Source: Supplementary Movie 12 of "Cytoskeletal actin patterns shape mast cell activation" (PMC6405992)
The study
The authors use high-resolution live microscopy to follow the cortical actin network of rat basophilic leukemia (RBL-2H3) cells, a mast cell model, while they are activated through their IgE receptors by landing on glass coated with TNP-BSA and IgE.

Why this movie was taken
It is the two-colour recording used to look at actin and granule secretion in the same cell. No drug is added. Cyan is Lifeact-citrine, which labels F-actin. Magenta is annexin V-Alexa 647, present in the imaging medium; it binds phosphatidylserine exposed at the cell surface during secretion and is used as a sign of granule release. Single panel, seen in the plane of the glass by extended TIRF-SIM, which shows only about the lowest 100 nm of the cell, so a signal can also change if material moves away from the glass. One frame every 20 s, printed clock 0 to 560 s; whether 0 s is the exact moment of contact is not stated. Scale bar 5 µm.

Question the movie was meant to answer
Where and when does annexin V signal appear at the contact surface, if at all, and how does it relate in space and time to the F-actin network?

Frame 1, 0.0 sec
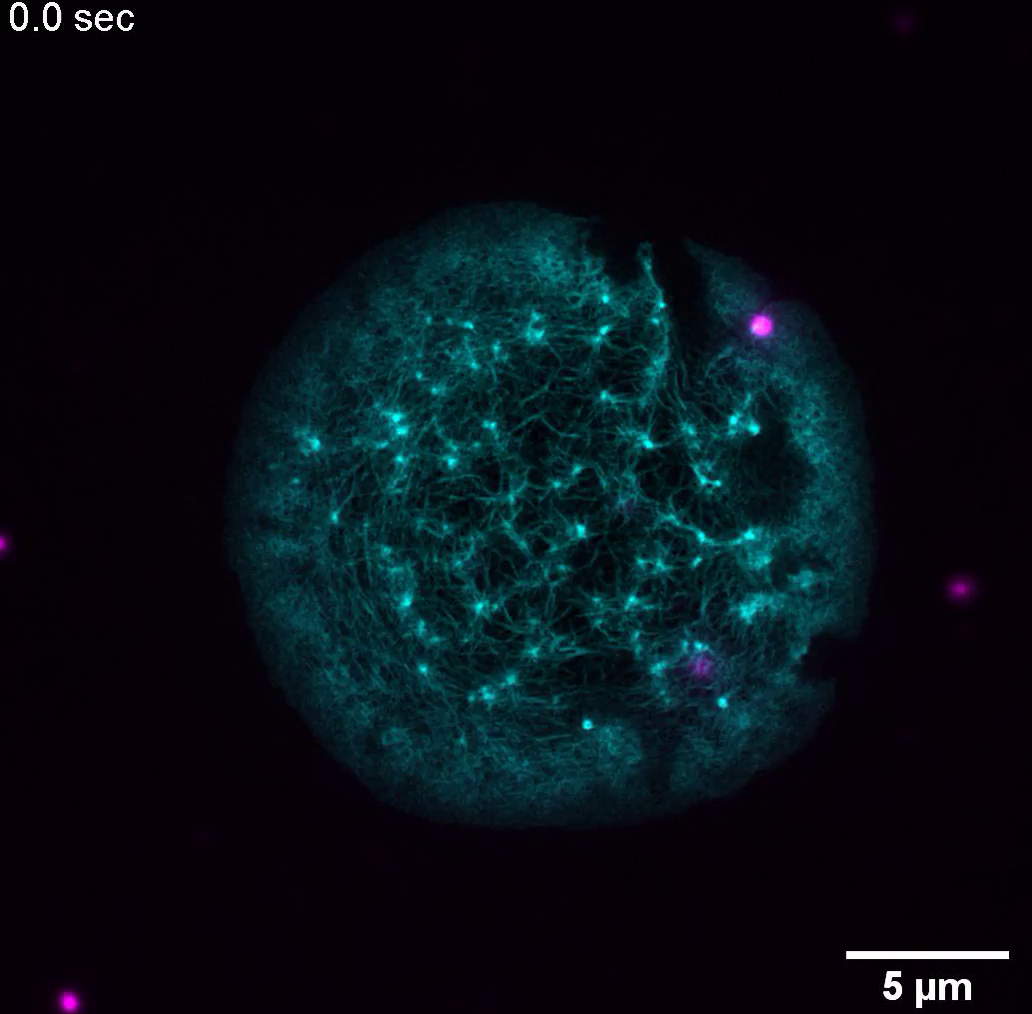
The system is a mast-cell-like RBL cell pressing onto antigen-coated glass. IgE held by its FcεRI receptors is cross-linked by TNP-BSA. In mast cells generally, this triggers Syk and calcium signalling, which drives both actin remodelling and fusion of secretory granules with the plasma membrane. Cortical actin may act as a barrier to granules or may help carry and dock them [PMC8007931]. The movie tests this by following F-actin (Lifeact) alongside annexin V, which binds phosphatidylserine exposed during secretion.

The cell already has a contact about 20 µm across, but one frame cannot tell how far spreading has gone. Its rounded margin holds a fine, dense actin meshwork, probably branched and Arp2/3-nucleated as in other lamellipodia, so the edge could still be advancing. The interior carries an open network of filaments and bundles converging on bright, aster-like foci, with actin-poor gaps between them. Notches in the margin are places where the membrane has not spread or has lifted out of the TIRF field.

There is little sign of secretion yet. Annexin V marks one bright spot near the margin and a faint patch beneath the cell, but similar spots lie on bare glass, so these could be debris or vesicles stuck to the glass. Convincing release would be new annexin V signal appearing under the cell, provided the probe can diffuse into that narrow cleft.

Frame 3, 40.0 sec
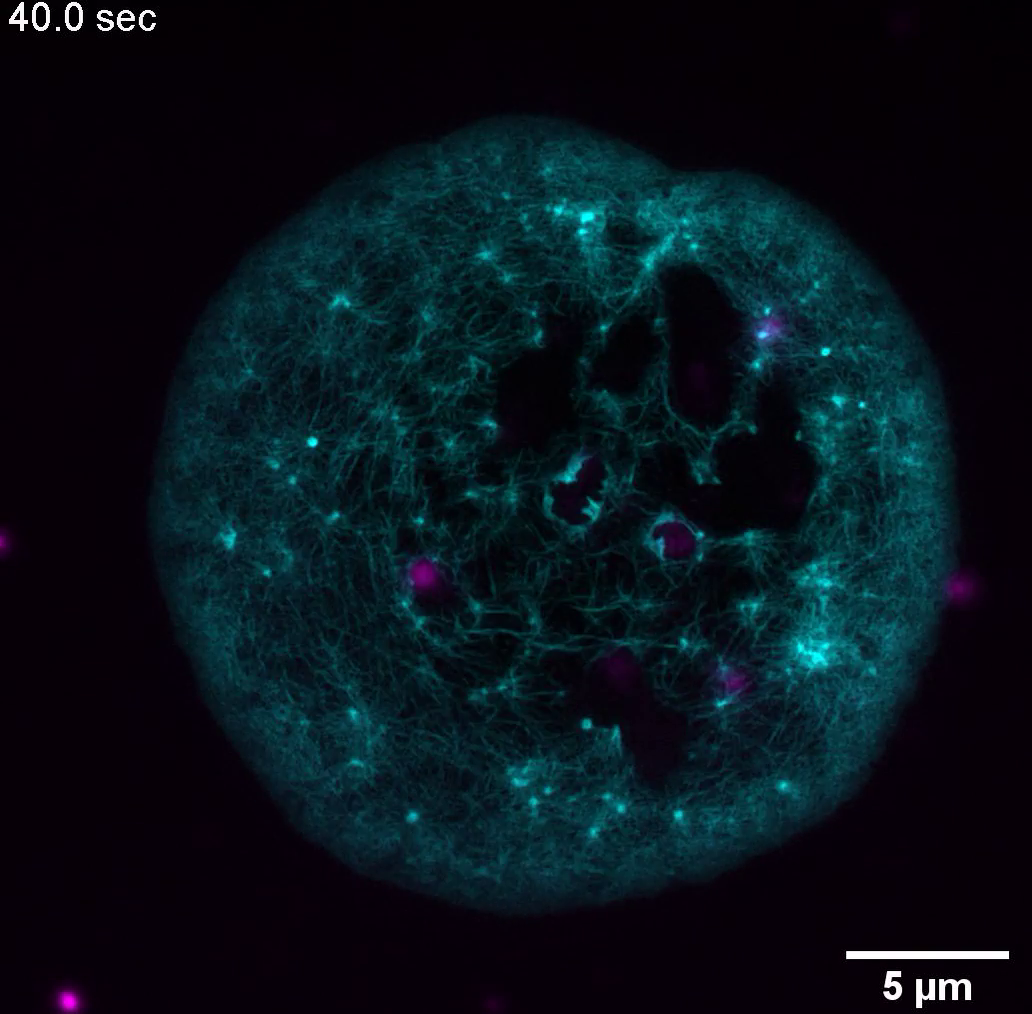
The cell is spreading fast. In 40 s its contact widens from about 20 to 25 µm, over 50% more area, as the actin-rich margin advances and closes its notches. Behind it, the interior network has fewer foci and opens into sharply bounded, actin-free areas up to several micrometres wide. There the cortex has either been disassembled or lifted from the glass with its membrane.

The first plausible secretion signals appear here. One new annexin V patch is already visible under the cell at 20 s and brightens by 40 s, when others join it, several within actin-poor gaps. Two small gaps have dense actin rims, with clear annexin V in one and faint signal in the other. Actin may be remodelling around fused granule membrane, but defocus at 20 s hides whether the clearing came first. The largest gaps hold little annexin V, so clearing alone does not guarantee detectable release.

The bright marginal spot stays put while the cell spreads over it, supporting glass-bound material, but it fades to about a fifth between 0 and 40 s as actin puncta gather around it. The cell has perhaps displaced it or taken it up.

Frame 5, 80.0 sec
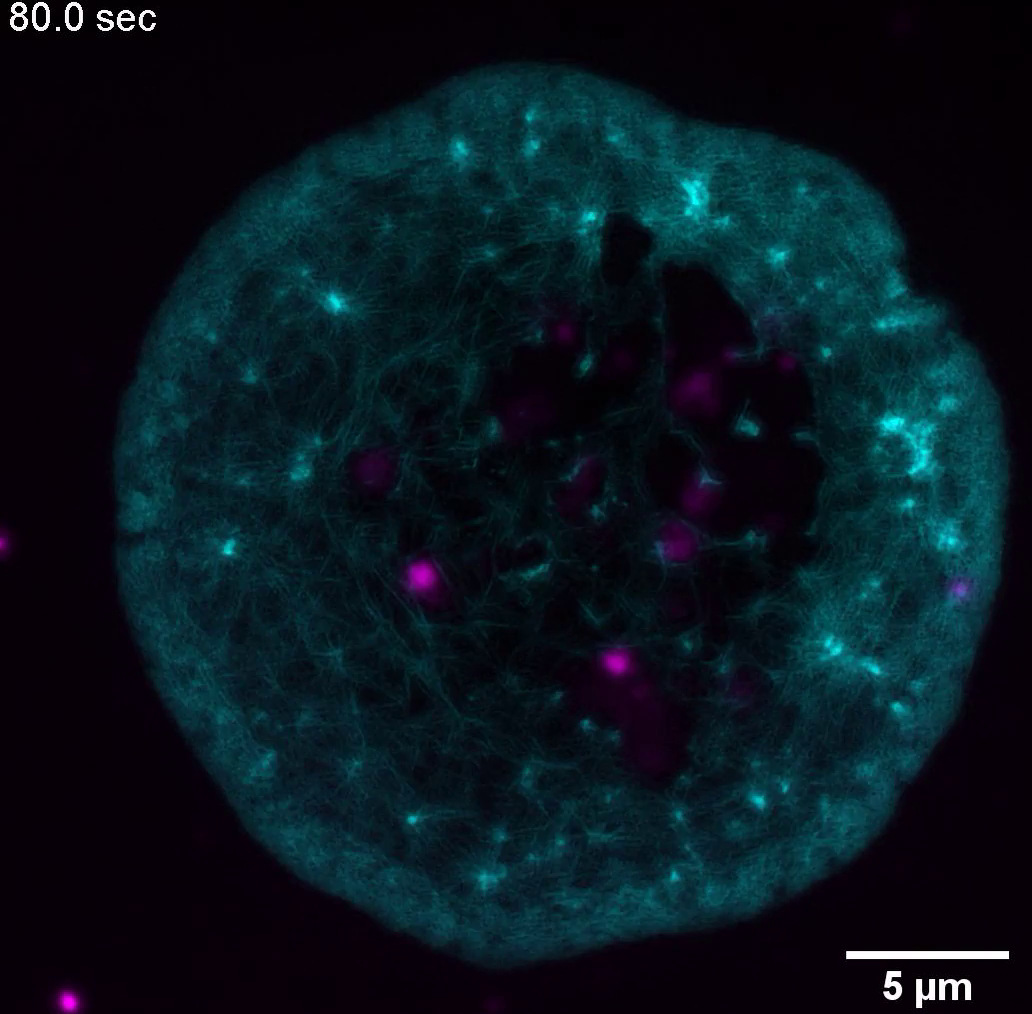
Secretion signal is now building up in the actin-poor centre while spreading slows: the contact widens only from about 25 to 27.5 µm. Annexin V appears or strengthens in the large gaps that were nearly empty at 40 s, and two established patches beneath the cell brighten in place. In those large gaps, actin loss clearly preceded detectable phosphatidylserine. This fits a cleared cortex giving granules access to the membrane, but slow probe entry into the cleft, or slow binding, could also delay the signal.

The actin rims around the two small gaps break up by 80 s while their annexin V persists, so the rims look transient, although this frame is softer and exaggerates the loss of fine filaments. The outer lamella stays actin-dense and gains no annexin V of its own. Two patches beside denser actin fade to near background. Both were already present at 0 s, so they are probably material stuck to the glass that the cell has covered, displaced or taken up, rather than membrane released and retrieved since activation began.

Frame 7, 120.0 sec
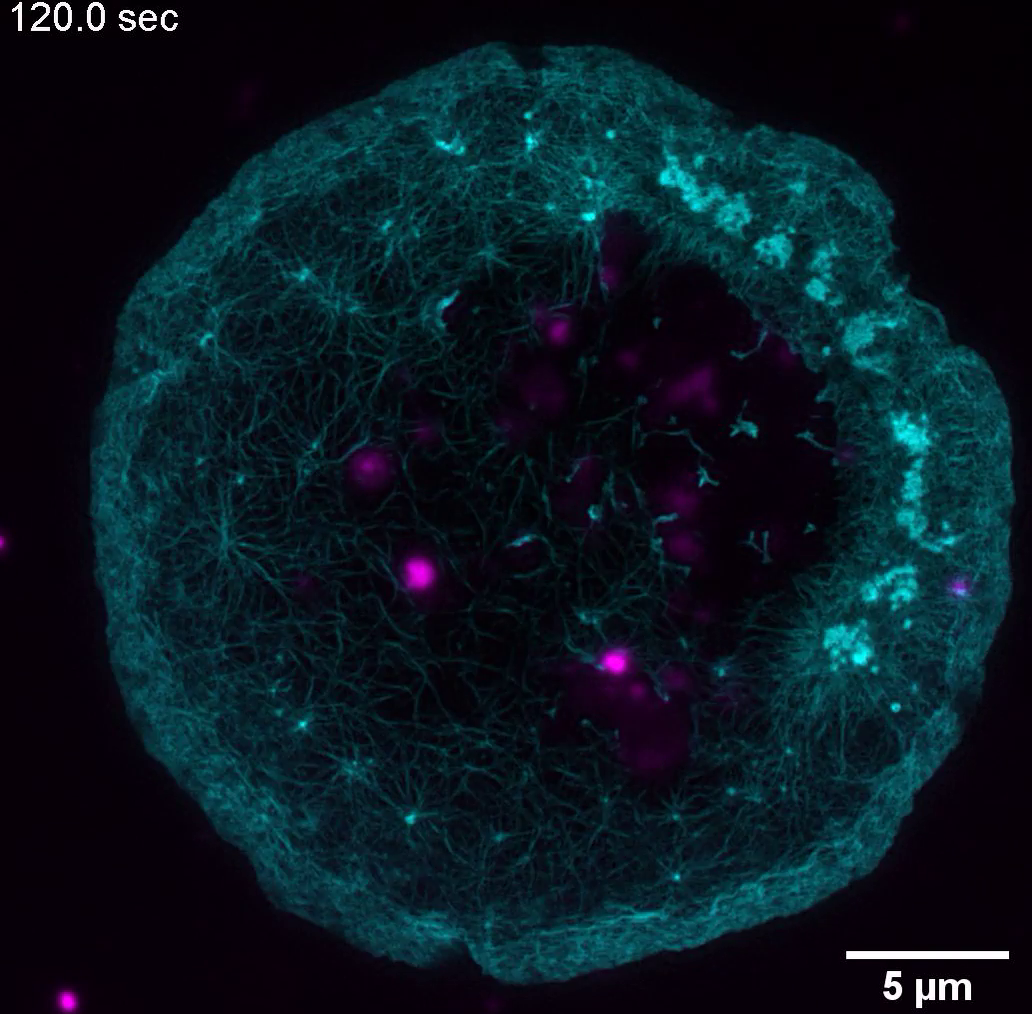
The cell is shifting from spreading to rebuilding its cortex, as its width grows only from about 27.5 to 28.5 µm, and the once even network loses its symmetry. Neighbouring off-centre gaps merge as the strands between them disappear, leaving short, branched actin remnants in one large cleared zone of about 45 µm². Severing and depolymerisation probably outpace assembly there, although lifting of the membrane from the glass could add to the loss. In the lamella beside this zone, scattered foci enlarge into an arc of actin clusters with radiating filaments. They look like self-organised asters. In a companion recording of an RBL cell on the same kind of glass such clusters are rich in Arp2/3, so local branched nucleation probably builds them. An adhesive, podosome-like role is untested. Fine filaments elsewhere look clearer mainly because focus has improved.

Annexin V remains concentrated beneath the interior, with none building up at the clusters. A small gap near the inner edge of the lamella, almost empty at 80 s, now contains annexin V, another case of clearing before detectable phosphatidylserine. Deeper patches were already labelled, so slow probe entry alone is a less likely explanation for this delay. Much of the large zone still has little signal, so low actin may permit release without being sufficient for it.

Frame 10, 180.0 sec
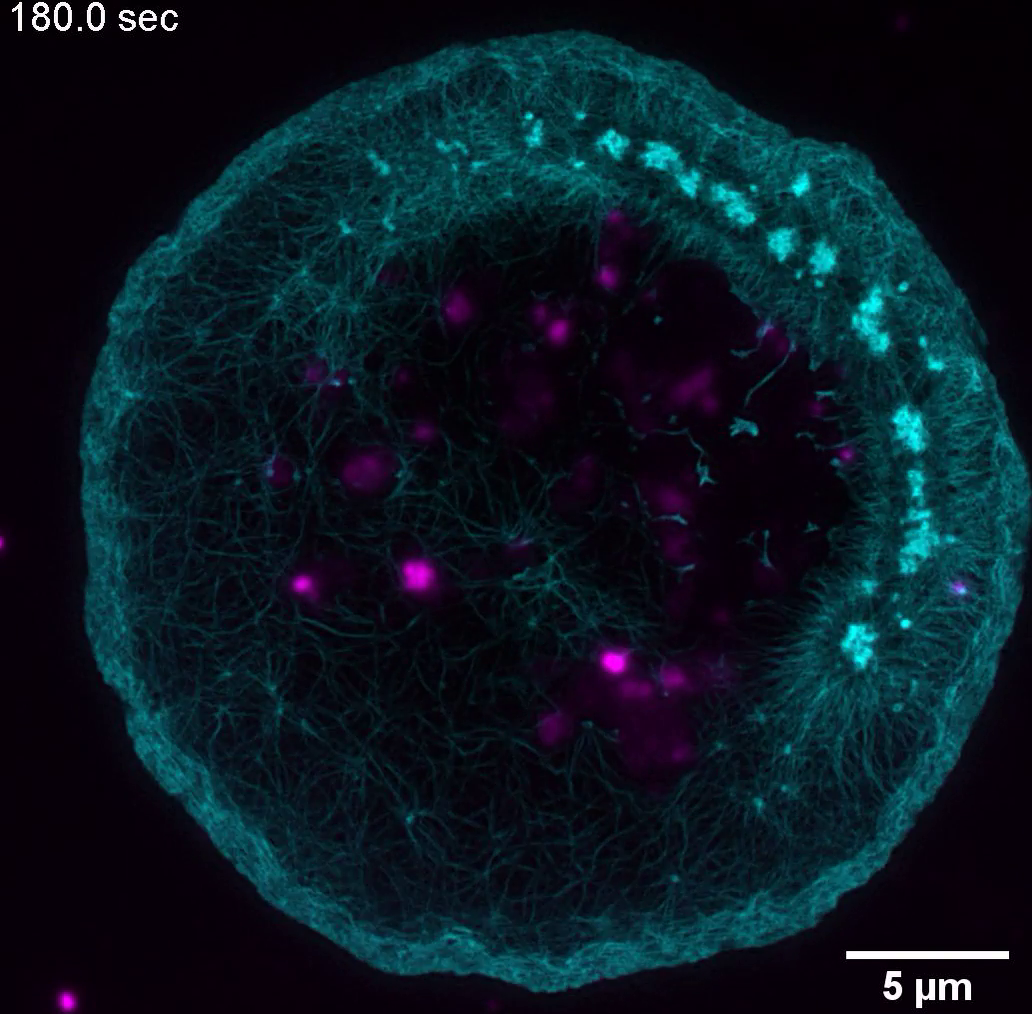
The cell keeps secreting after spreading has almost stopped: its contact widens by under 1 µm, mainly as the margin's notches fill in. New annexin V spots now appear on the side still covered by filament network, not only in the large cleared zone. One is clear by 140 s and keeps brightening to 180 s. Another appears where a small actin-rimmed hole opened first, so local clearing may suffice. A gap beside a dense actin patch also gains signal as the patch disappears. The established patches brighten too, so the signal grows at old sites as well as new ones.

Inside the cleared zone, branched actin remnants stay sharp and nearly stationary for 60 s. The membrane there must remain close to the glass, at least locally, which favours true cortical disassembly over wholesale lifting.

Actin is meanwhile reorganising outward. Many interior asters lose their bright cores, while the lamella's clusters become more compact and discrete, with radial filaments on both sides. They still gain no annexin V, so they are sites of actin assembly rather than of detectable release.

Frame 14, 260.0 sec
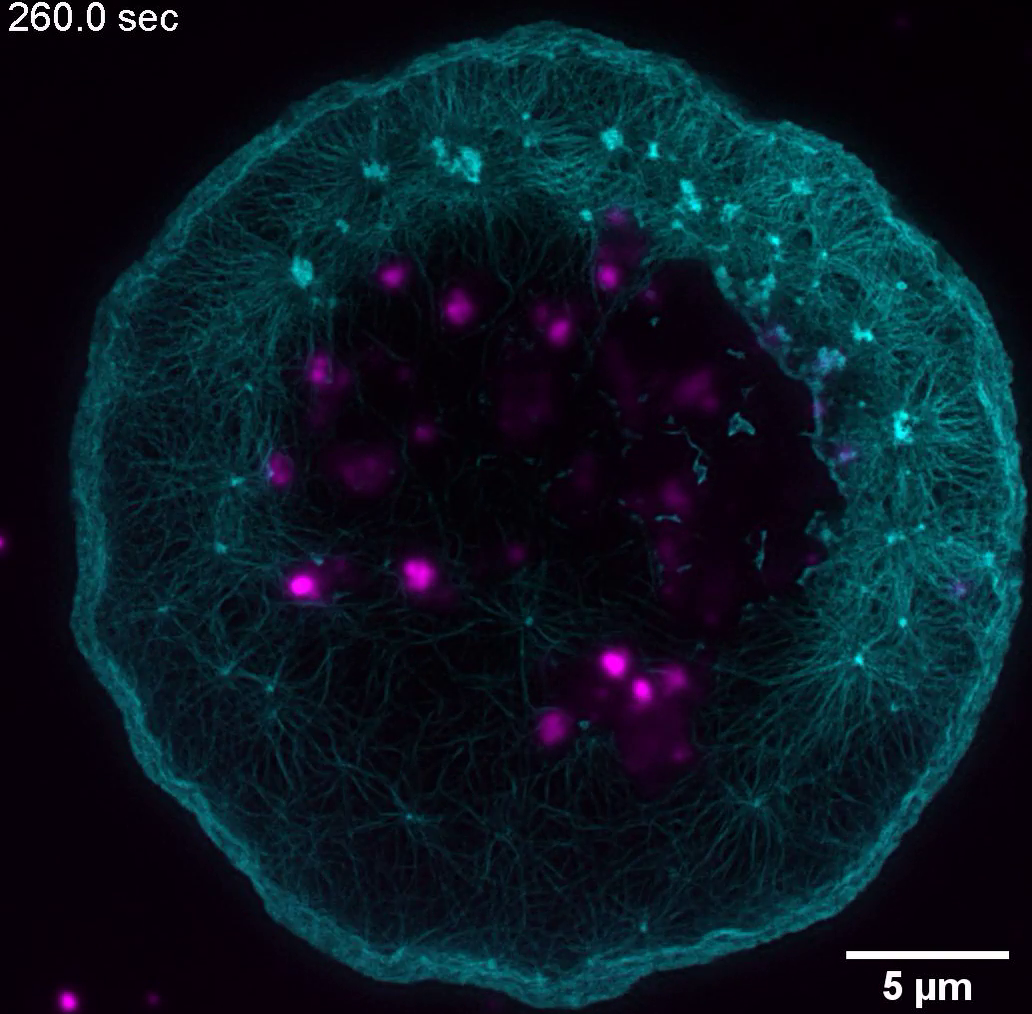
The cell has all but stopped spreading and is remodelling its cortex, clearing actin in one region while rebuilding it in another. Contact width rises only from about 29.5 to just under 30 µm, and the dense marginal band narrows on the side opposite the cleared zone, probably because branched assembly there has slowed. The central network thins further, extending the actin-poor area toward that opposite side, to about 105 µm² in all. Annexin V spots strengthen there, several more than doubling in 80 s, and a bright one appears within an already labelled patch nearer the lower lamella. One spot briefly sits inside a clearer actin rim.

The lamella's older clusters shrink or break up into small asters with long radial filaments, while others grow farther along the arc. These clusters therefore turn over within a minute or two, as expected of self-organising actin foci.

Beside the large cleared zone, the lamella's inner edge sharpens and advances roughly 0.5–1 µm in places, overlapping annexin V spots that had lain at the boundary. Another spot appears with an actin clump just inside it. Actin may be reassembling around or over released membrane, so from here overlap need not mean secretion through intact cortex. The cleared zone's interior does not refill; one long remnant detaches, shortens and disappears.

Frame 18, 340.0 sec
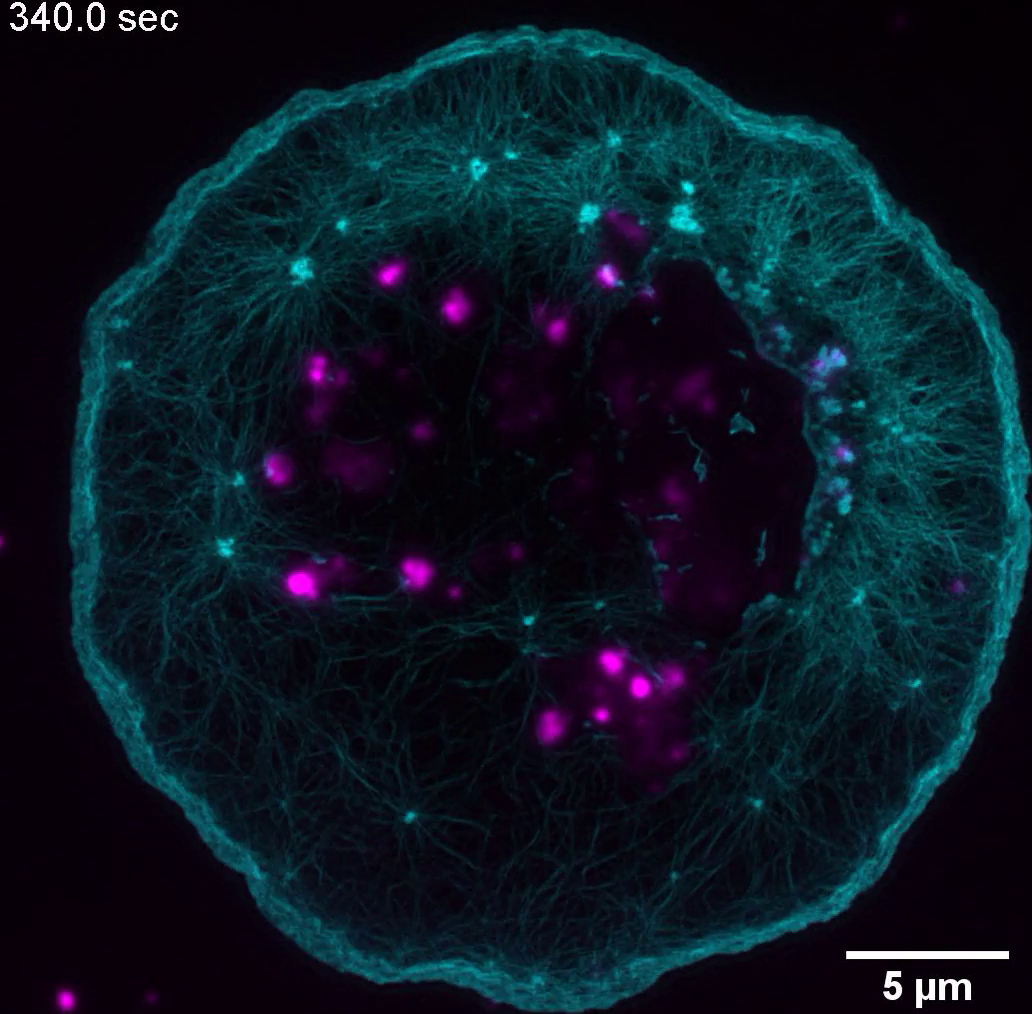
The cell goes on exposing phosphatidylserine while it rebuilds cortex along the edge of the large cleared zone. Few new annexin V sites open, mostly small ones in actin-poor areas nearer the lower lamella, but many established spots brighten by roughly a third to four fifths. Total signal beneath the cell climbs about as fast as before, while a spot stuck to bare glass does not brighten. Granules may keep fusing at the same sites, or annexin V may still be binding membrane exposed earlier.

The lamella's ragged inner edge fills its notches within about 40 s, advances up to roughly 1 µm and becomes a smooth arc with a thin actin rim. That shape suggests assembly under tension, though the membrane settling back onto the glass could contribute.

Behind this edge, actin clumps form a row. Some surround or overlap annexin V, while others have little, so the clumps do not report release by themselves. Actin also builds on an annexin V spot at the zone's upper border that was already bright at 260 s. There, actin clearly follows phosphatidylserine exposure, as actin coats follow granule fusion within seconds in pancreatic acinar cells [PMC3388092], though here it takes minutes.

The large lamellar cluster beside the cleared zone disperses, leaving radial filaments. The outer contact barely changes, but its dense marginal band narrows on this side too.

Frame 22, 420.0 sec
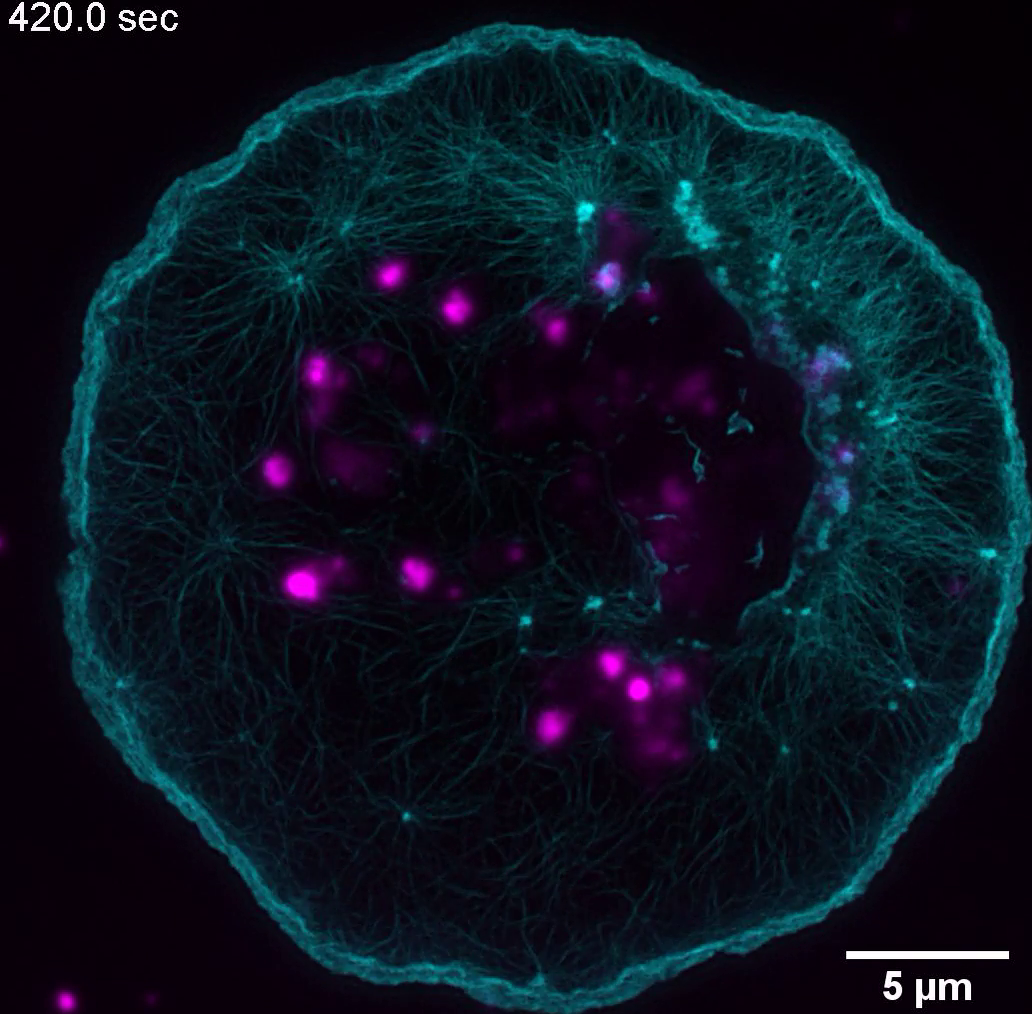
The cell is moving from focal actin assembly toward a sparse, filamentous cortex, while annexin V keeps accumulating at its established sites. On the side opposite the large cleared zone, several asters lose their dense cores by 420 s but keep their radial filaments. Lamellar actin on that side falls by about a third while the marginal band holds its intensity, so this is real loss rather than fading of the label. Nucleation at these foci has probably declined, while the filaments outlast the cores or are still being renewed.

Thin, curved filaments now extend into the depleted centre between annexin V spots, evidence that clearing there is reversible. The large cleared zone stays open with its remnants in place. A thin actin border becomes clearer along its central side and its lower edge smooths, but neither shows the zone filling in.

Many annexin V spots brighten further, by about 10–30%, but almost no new ones open; a small spot near the lower lamella is gone from its place by 380 s. Continued release at old sites, or continued binding to exposed membrane, would both look like this. Actin thickens around the labelled spot at the zone's upper border and appears on a weaker central one, but an actin patch beside another disappears. Actin association after phosphatidylserine exposure is therefore variable and sometimes transient, perhaps reflecting membrane stabilisation or retrieval.

